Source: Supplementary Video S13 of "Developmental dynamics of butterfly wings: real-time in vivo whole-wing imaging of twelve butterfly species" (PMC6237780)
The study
The authors photograph the wings of living butterfly pupae over days to follow wing tissue and colour pattern development in nymphalid, lycaenid and pierid species. In the forewing-lift method, the right pupal forewing is lifted with forceps within 30 min of pupation, and the exposed forewing and hindwing surfaces are covered with transparent plastic wrap.

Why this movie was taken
It is one of the lycaenid recordings, showing one Zizeeria maha argia pupa (stock from Osaka) in the forewing-lift configuration. The supplement labels it forewing and hindwing, but the matching figure is about the ventral forewing. It is a single-view, ordinary colour photographic time-lapse with no fluorescent marker; colours are those of the tissue itself. A Canon EOS Kiss X2 with close-up lenses took one image per minute, starting within 1 h of pupation. No clock or scale bar is visible in the frames supplied; the real time between distinct movie frames and the exact end time are not stated.

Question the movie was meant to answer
How do the appearance, size and colouring of the exposed pupal wing change over development, and when and where does any pattern appear?

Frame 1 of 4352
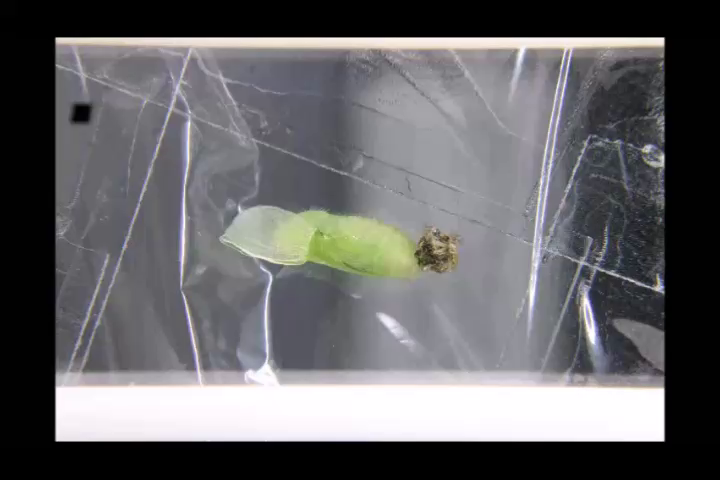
The subject is a freshly formed *Zizeeria maha* pupa, with its larval skin still bunched at the abdominal tip. Its right forewing has been lifted off the body, exposing the ventral surface that normally lies hidden against the hindwing. In butterflies generally, a pupal wing is a flat sac of two epithelial sheets, dorsal and ventral, under thin pupal cuticle, with haemolymph, tracheae and nerves running between them. Over days, some epithelial cells become scale and socket cells. The scale cells enlarge, secrete cuticle and finally make pigment, according to positional signals interpreted earlier. The recording asks when and where that programme becomes visible on this wing, and whether the wing changes size first.

At present the forewing is an unpigmented, translucent sheet, clear enough that the green body shows through its base. Faint lines run lengthwise, crowding toward one margin; they are probably veins or tracheae, though folds in the soft cuticle could look similar. No spots or bands are visible, which fits a wing before scale pigmentation but does not show that patterning signals are absent. The body's green probably comes from haemolymph and fat body seen through thin cuticle. The hindwing's outline cannot be separated confidently from the body.

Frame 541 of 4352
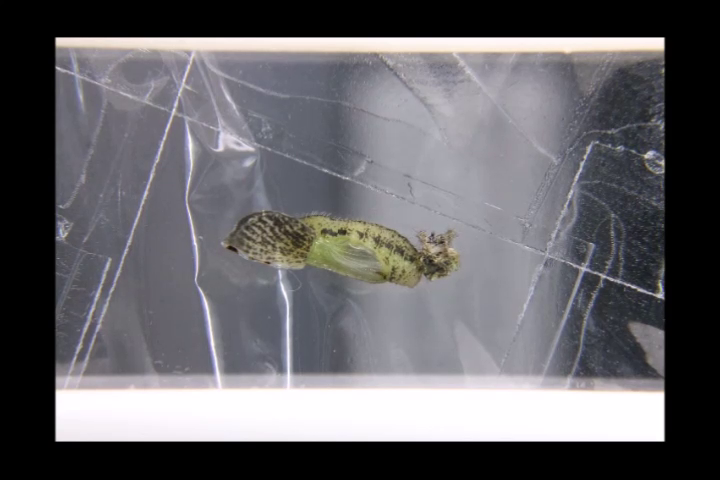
The pupa is tanning its new cuticle, not yet colouring its adult wing. A dark spot near the forewing's free end is the first mark to appear. Mottling then spreads over the lifted forewing and as blotches along the back of the abdomen, all early in the interval, and afterwards hardly changes. After moulting, insect epidermis typically supplies catecholamines that are oxidised into melanin and protein crosslinks, hardening the case in hours. Scale pigments normally come days later, so these streaks are probably pupal cuticle. They need not all be normal camouflage: in this study's recordings of the same species, forewings left in place carry only sparse specks, whereas another lifted forewing is as boldly streaked as this one, so lifting may have enhanced the melanisation.

The hindwing, now distinguishable from the body, stays pale green with fine lengthwise lines, probably tracheae or veins. Its surface is normally covered by the forewing and its cuticle probably stays thin and little tanned. The forewing's ventral face is normally hidden too, so its mottling probably lies in the dorsal, outward cuticle and shows through the sac. This will partly mask later events.

The spot at the free end, which darkens ahead of everything else and then stays confined, is perhaps wound melanisation from lifting. The forewing shows no clear net growth or shrinkage.

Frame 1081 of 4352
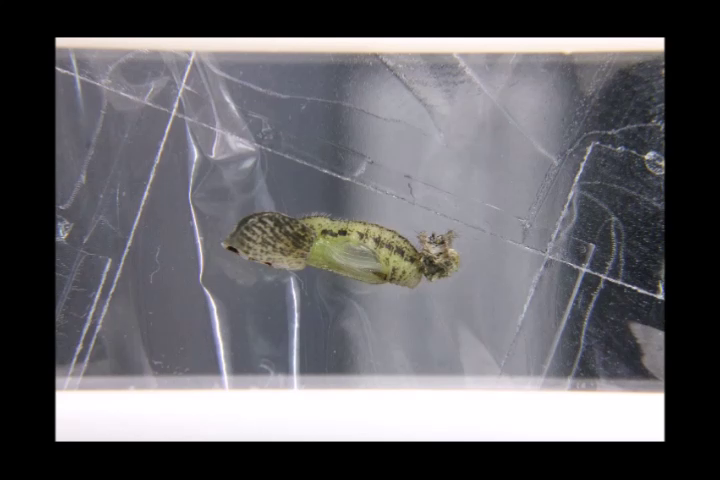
The pupa has passed from rapid cuticle tanning into a quieter phase in which no adult colour pattern is visible. The dark marks on the forewing and abdomen keep their positions, as expected of pigment fixed in hardened cuticle. The spot at the forewing's free end neither spreads nor fades much, which is compatible with a sealed, melanised wound but does not prove one.

The forewing's mottling gradually softens, its dark streaks becoming less distinct against a duller, greyer wing. Hardened cuticle is unlikely to lose pigment, so the ventral epithelium facing the camera is probably turning more opaque and veiling the dorsal cuticle behind it. Cell rearrangement or early scale-cell growth could do this, though a lighting or focus change could contribute.

The hindwing remains green with pale lengthwise lines, and neither wing changes clearly in outline. In other butterflies, scale-cell precursors are specified and begin growing well before pigment appears, so this colourless period need not be inactive.

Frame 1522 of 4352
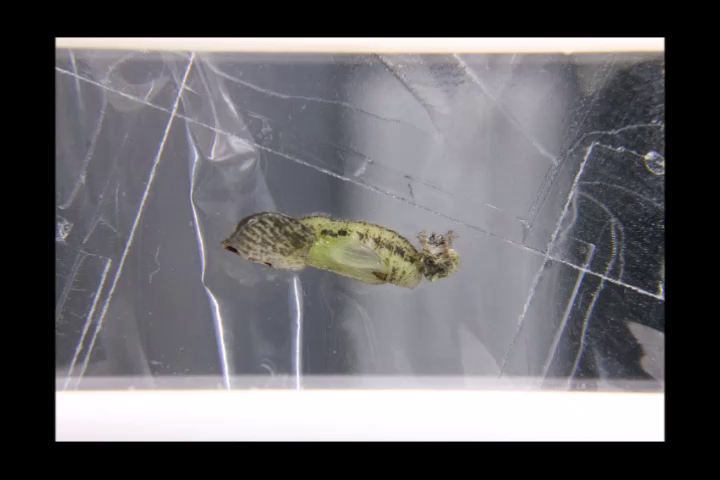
The wing tissue is still in its unpigmented phase, but both exposed wings are slowly becoming less transparent. The forewing lightens a little, mainly nearer its base, where a green cast from the body still shows; toward the free end it stays grey-brown. The mottling loses some contrast but keeps its layout. The hindwing changes too: its pale lengthwise lines, distinct at first, lose contrast over a slightly paler ground.

Because both wings lose internal detail, thickening or roughening of the epithelium nearest the camera is a reasonable guess. In other butterflies, scale precursors enlarge and push out cuticle-covered projections at about this stage, and such projections scatter light before they hold pigment. Withdrawal of the epithelium from the pupal cuticle, or a changed amount of haemolymph within the wing, could look similar, and individual scales are not resolved here.

The dark spot at the forewing's free end gains a brownish edge and the tissue beside it darkens, but it barely spreads, so any injury there seems contained. Neither wing clearly changes size, and no adult spots appear.

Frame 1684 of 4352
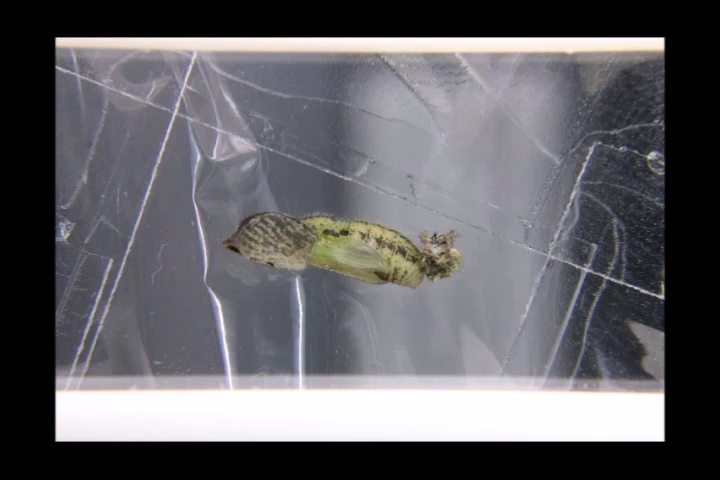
The pupa shows little outward change over this stretch, so its wings remain in the colourless phase. The forewing keeps its outline and its fixed cuticular mottling, and no adult spot or band appears on it. The hindwing stays pale green with its whitish area. Fine lengthwise lines can still be made out there, so the epithelium over them must still be fairly translucent.

The dark spot at the forewing's free end does not spread, consistent with contained damage. The slight displacement of the animal is shared by the wrap, so it is not wing growth.

In other butterflies, scale cells extend and build cuticle before making pigment. That could be under way here, but this view cannot separate it from a pause in development.

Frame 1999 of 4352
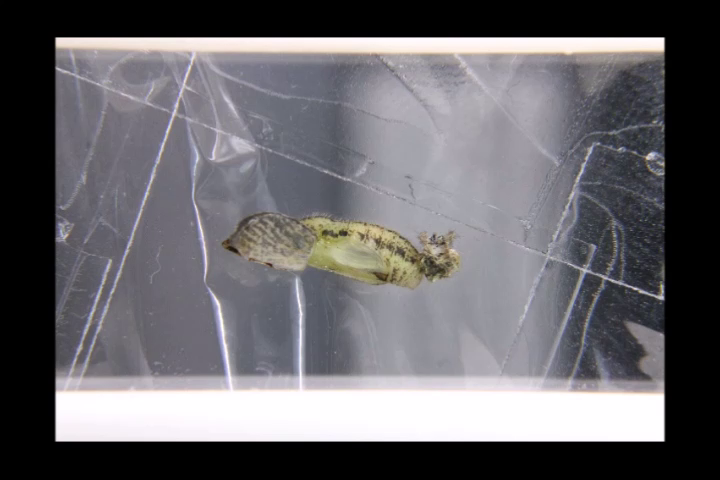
The wings resume their slow loss of transparency, still without adult pigment. The forewing drifts from brownish grey toward a paler, milkier grey, and its streaks soften while keeping their positions. The hindwing's whitish area becomes smoother and more solid, and its fine lengthwise lines are harder to follow by the end. Both changes are gradual, with no sudden step.

Paling in both wings favours light scattering over pigment synthesis, because most scale pigments would add colour or darken them. Scale cells lengthening and laying down colourless, ridged cuticle would probably have this effect, and scales of other butterflies turn whitish before they colour. Air or fluid gathering between epithelium and pupal cuticle remains possible, and individual scales cannot be resolved to decide.

The forewing keeps its outline, so there is no clear growth or contraction, and the dark spot at its free end stays confined. No adult spots show on either wing, though the cuticular streaks could hide faint early ones on the forewing.

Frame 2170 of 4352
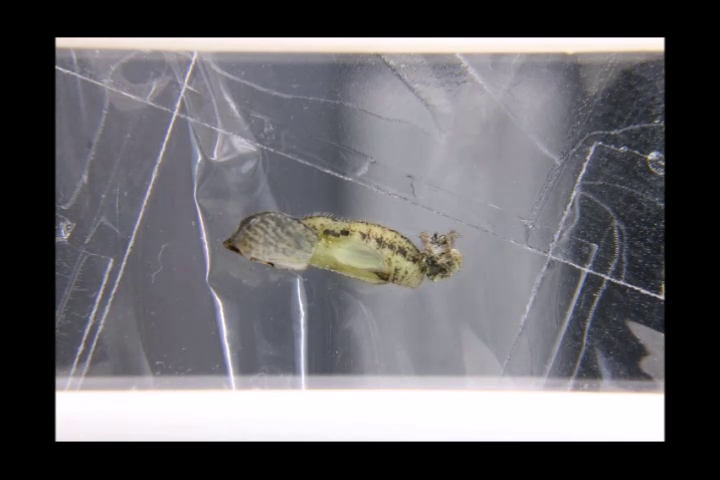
Both wings keep whitening, and the forewing does so faster than before. Near its base it gains about as much lightness as it did over the whole previous interval, which was nearly twice as long. Its streaks soften further but stay in register, which fits the same fixed pupal pigment being seen through an increasingly cloudy epithelium. A slight focus change could soften streaks but would not lighten the wing.

The hindwing also pales, and its surface looks smoother. The back of the abdomen hardly changes in tone over the same span, so a general lighting change is an unlikely cause. Parallel paling in two wings suggests that both are building light-scattering scale cuticle on a shared developmental schedule, although individual scales are not resolved.

Neither wing changes its outline clearly, and the dark mark at the forewing's free end stays confined. No adult spots emerge.

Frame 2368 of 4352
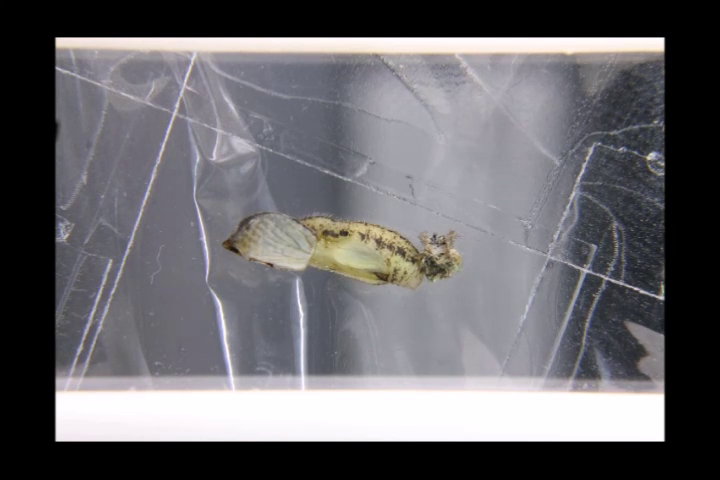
The forewing enters its clearest whitening yet, probably because its ventral scale cells are building colourless, light-scattering cuticle. Oblique lines running along the wing, probably veins or tracheae, emerge first between the fading streaks. The surface then pales further, until by the end it is milky white and largely veils the mottling behind it. Fluid or air gathering under the pupal cuticle could also whiten it, and scales are not resolved.

The free end stays brownish and streaked, with a fairly distinct border against the white area. That border may mark the edge of the adult wing: in other butterflies, tissue beyond the future margin dies and leaves bare pupal cuticle. Delayed or injured distal tissue is an alternative.

The abdomen shifts from green toward yellow, perhaps as fat body or haemolymph changes. The hindwing, already paler, alters less, and neither wing shows adult spots or clear change in outline.

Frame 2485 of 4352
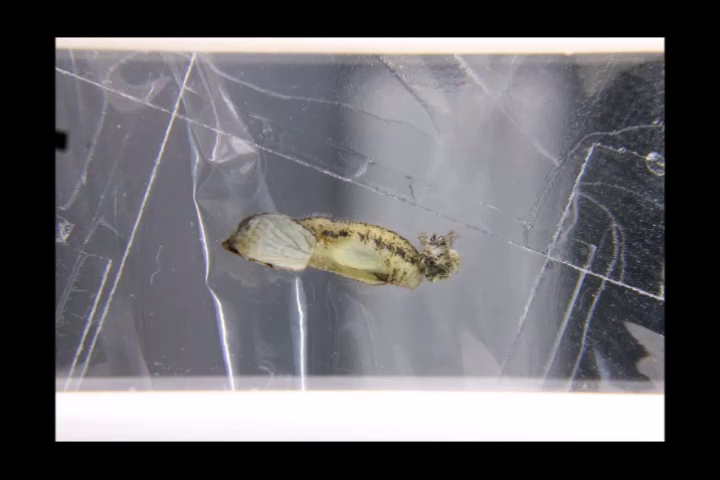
The forewing consolidates its whitening instead of starting a new step. Its milky surface becomes a little more even, and the remaining grey streaks soften gradually, most noticeably toward the brownish free end, where pale patches blend together. Scale cells there are probably still thickening their colourless cuticle, so light scattered by them increasingly hides the tanned pupal cuticle behind. The softer distal streaks make the border I described less crisp, which weakens it as evidence for the adult wing margin; a gradient of maturation toward the tip would also fit.

The oblique lines across the white area, probably veins or tracheae, keep their layout, so the tissue between them is not visibly rearranging. The hindwing stays pale greenish white and hardly changes. Neither wing alters its outline, and no adult spots appear. In other butterflies, pigment synthesis follows this whitish stage, but nothing here shows that it has begun.

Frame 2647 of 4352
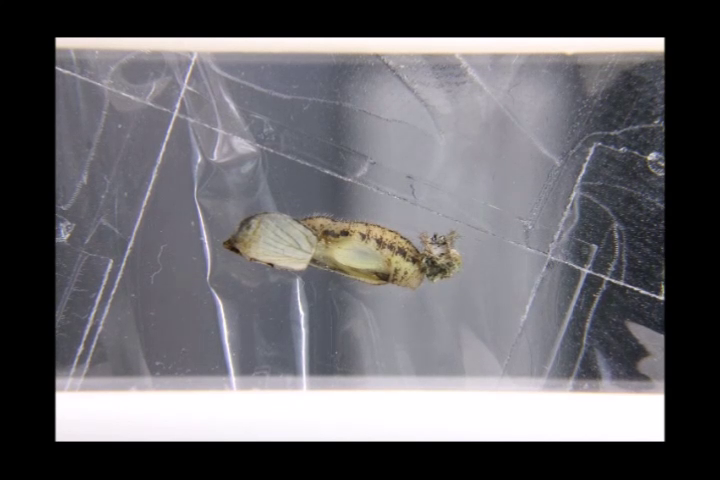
The forewing stays in its colourless, whitening phase, with only small changes. The grey streaks toward the brownish free end soften a little more, and that region draws closer in tone to the milky area nearer the base. This gradual blending favours a maturation gradient, with distal scale cells probably reaching the same opacity later, over a sharp boundary between living wing and bare cuticle. The narrow dark tip itself does not pale, so dead or injured tissue, or bare cuticle, could still account for that part.

The oblique lines, probably veins or tracheae, keep their layout and the wing its outline. The hindwing remains pale and barely changes. The abdomen loses a little more green and looks more tan between its fixed dark blotches, perhaps because fat body or haemolymph is changing as adult tissues form, though a small lighting shift could add to this.

No adult spots appear on either wing, so pigment synthesis is not yet detectable.

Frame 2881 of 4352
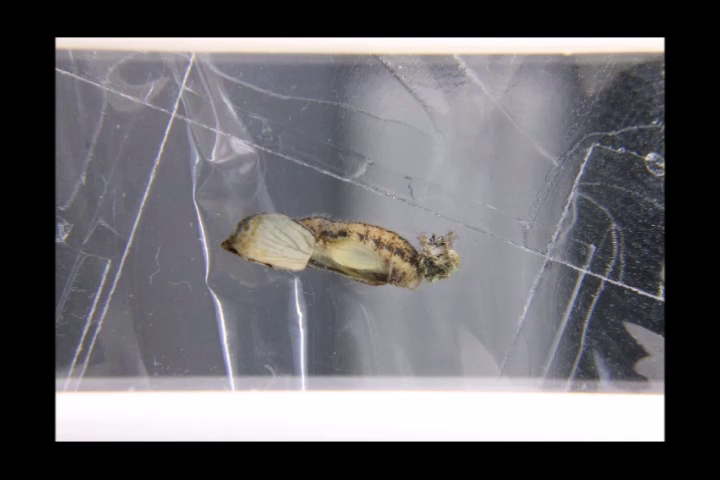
The adult body is becoming visible beneath the pupal cuticle, and the forewing surface is taking on a warmer tone. The abdomen loses its remaining yellow-green and turns pinkish tan while the fixed dark blotches stay put. The change is slight at first and strongest in the second half of the interval toward the rear, which also darkens. The surroundings keep nearly the same tone, so lighting alone is unlikely to explain this. Adult epidermis, scales and hairs are probably becoming opaque or starting to colour over the fat body and haemolymph, though changes in those tissues could contribute.

The forewing shifts more gradually from greyish white to cream, including part of its streaked distal region. Its scales are probably still maturing; the cream tint could reflect cuticle hardening or a first trace of pigment, but it is too diffuse to call pattern. The oblique lines and outline persist, and the narrow tip remains dark.

The hindwing becomes slightly creamier, and the exposed body beside it darkens somewhat. Neither wing shows distinct adult spots.

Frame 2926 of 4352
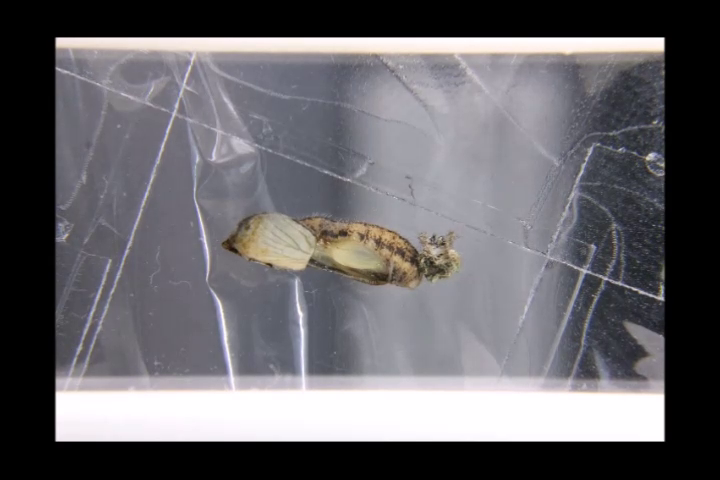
The wings and body have stopped paling and are starting to warm and darken. The forewing's streaked distal region becomes yellower and loses a little lightness, while its grey-brown patches keep their contrast. It is therefore not becoming more opaque in this interval, which adds nothing to the idea that distal scale cells whiten late. A brief brightening of the whole scene makes the wing look paler for a time without changing it. The yellow tint could be scale cuticle hardening, early scale pigment or tanned pupal cuticle showing through; this view cannot tell which.

The rear of the abdomen continues to darken and the outer part of the hindwing dims slightly, so the colour change already under way in the body is going on and may be starting in the hindwing. Shared late hormonal control would be a plausible reason, but nothing here reports it.

The forewing's oblique lines, probably veins or tracheae, keep their layout, and the wing keeps its outline. Neither wing shows discrete spots, so patterned pigment synthesis is still not detectable.

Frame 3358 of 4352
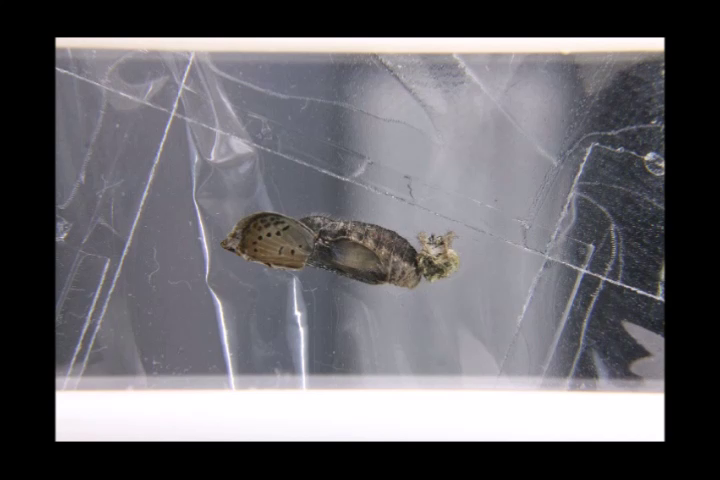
The forewing's scale cells switch to patterned pigment synthesis, and the adult ventral pattern appears at last. The wing first warms to amber, mainly along its leading edge and outer part. In that amber area one spot toward the leading edge darkens slowly, and the rest of its arc and the isolated marks nearer the base then sharpen together. This agrees with other pupae of this species, where one spot of that array comes first and its neighbours follow (PMC8320941). The ground turns grey-brown while most spots are still sharpening, not after they are finished. The spots intensify in place, so scale cells at preset positions probably make melanin earlier or more strongly than their neighbours, rather than pigment spreading outward. The amber phase may be early pigment or cuticle sclerotisation.

The hindwing darkens without clear spots, its centre lagging behind its edges. Its exposed face should be dorsal, which in another recording of this species carries a row of dark marginal spots; here that margin may be out of view. The body blackens over the same period, hiding much of the old cuticular blotching, probably as adult scales and cuticle melanise together under late hormonal control.

A pale rim and tip now lie outside the darkened forewing, so an adult margin inside bare pupal cuticle is likely, closer to the edge than the border of the first whitening suggested. The wing has not clearly enlarged.

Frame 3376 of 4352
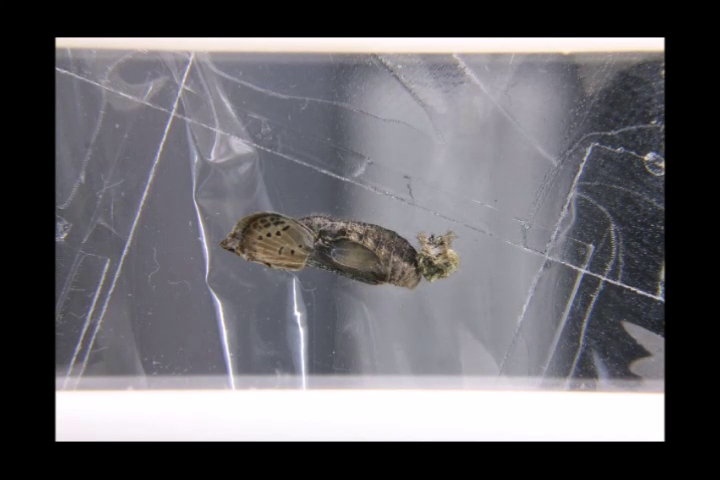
The forewing changes its surface instead of its pattern, probably as fluid around the finished adult wing begins to give way to air. Pale lengthwise streaks sharpen and multiply across its leading half, until that half looks finely pleated. This takes far fewer frames than pigmentation did, and it lightens tissue that had just darkened. Scale melanin is unlikely to be withdrawn so quickly, so a physical cause is more likely. In other insects, moulting fluid is resorbed shortly before eclosion. Drying and air entry here could reveal folds and scatter light between the veins, although shrinkage or damage in the lifted wing could look similar.

Most dark spots keep their positions, as expected of pigment fixed in scales, but an outer one becomes hard to see among the streaks. The paler hindwing centre persists with a slightly clearer border. The pupal case has not visibly opened, and the forewing has not expanded, so eclosion is not evident yet.

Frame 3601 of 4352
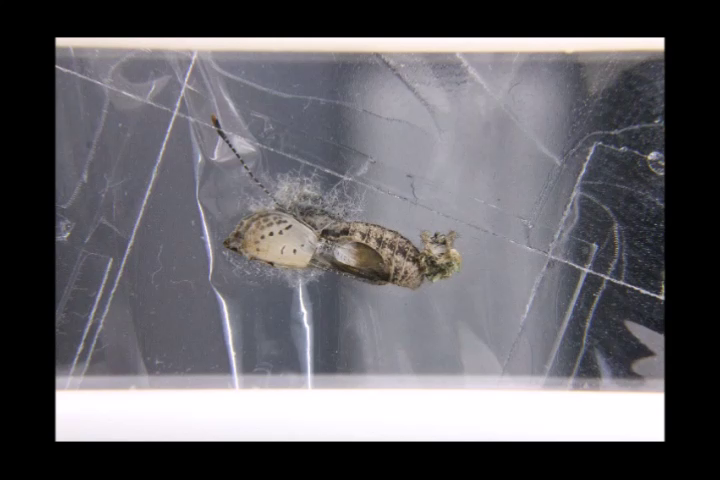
The butterfly dries inside its case and then begins to emerge, but does not finish within this interval. First the forewing's ground pales quickly from grey-brown to cream, while its dark spots hold their places. The base of the hindwing whitens over nearly the same stretch, starting with the forewing and before any opening of the case is seen; its outer part stays dark. This supports resorption of moulting fluid: air entering between dry scales probably scatters light, whereas melanin in the spots still absorbs it. Another pupa of this species in the study paled on both wings before its case opened. The grey-brown ground was therefore probably largely wet, translucent scales, so I overstated pigment synthesis there.

Pale fuzz then bursts out beside the forewing together with the base of a banded, clubbed antenna, which is fully extended moments later, showing that the head end has broken free. The fuzz soon surrounds the wing and is probably scales and hairs rubbed onto the wrap, though fluid could contribute. The abdominal blotches stand out against paler cuticle, suggesting air beneath the case or withdrawal of the body.

Afterwards the antenna swings back and forth repeatedly, good evidence of a living animal, but the body makes no headway. The forewing stays unexpanded, probably trapped by its case or the wrap.

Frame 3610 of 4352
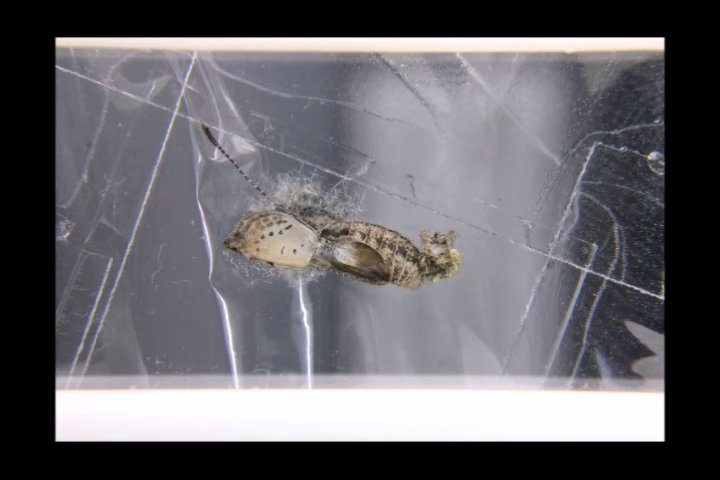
The butterfly is still alive but remains stuck partway through emergence. Its freed antenna swings a little toward the side of the forewing's free end and has settled by the later part of the interval. The club also changes its visible face: the orange-brown tip mostly gives way to a dark surface, so the shaft has probably rolled as well as swung. In insects generally, muscles in the head and in the first antennal segment move the antenna, while the long banded flagellum has no muscles of its own. The swing therefore probably reflects active movement at the base, or the head shifting beneath the wrap and carrying the antenna with it.

The forewing neither expands nor changes its spots, and the hindwing and abdomen hold still. Expansion normally needs haemolymph pumped into free, soft wings, so confinement by case or wrap still best explains its absence, although injury from lifting could contribute.

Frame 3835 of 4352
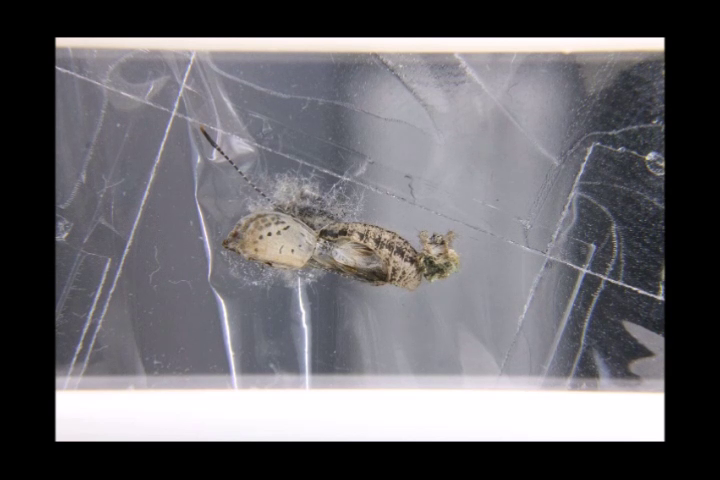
The outer hindwing now dries, completing what its base had begun earlier. Its brown, glassy area gives way to whitish, streaked tissue, with the pale zone at the base advancing little for most of the interval and then spreading quickly over most of the exposed face near the end. Air is probably replacing fluid between and within the scales, which restores light scattering. Fine lengthwise streaks appear as it pales, probably veins or folds in the unexpanded wing. I should therefore revise my earlier reading of the hindwing's darkening: much of it was probably wet, translucent scales over a dark body, not pigment alone. The long pause between base and outer part is compatible with passive evaporation after the case broke, although delayed resorption of moulting fluid is also possible.

The forewing keeps its spots and neither wing expands. The abdomen's cuticle looks drier and paler between its blotches. The antenna's orange-brown tip shows again early on, but its position barely changes, so the butterfly remains trapped and this is only weak evidence of continued movement.

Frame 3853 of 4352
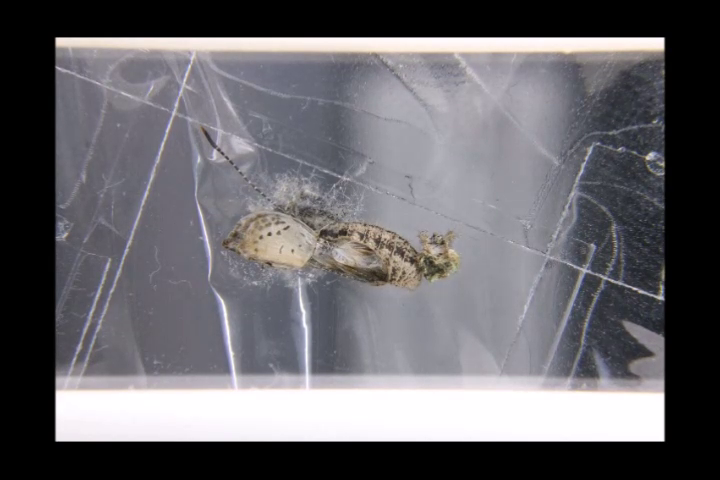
The butterfly makes no progress in emerging, and this short interval brings no clear sign of muscle activity. The antennal club keeps its place and shows essentially the same dark face with a narrow orange-brown tip throughout. It tilts and bows very slightly, in one direction only, and the banded shaft hardly shifts. A steady creep of this kind is what drying, curling cuticle or a slip against the wrap would give, so the case for a living animal rests on the antenna's earlier swings.

The hindwing stays whitish and streaked, so its drying has levelled off. The forewing keeps its spots and neither wing expands, which means the pattern is finished but inflation is still blocked or has failed.

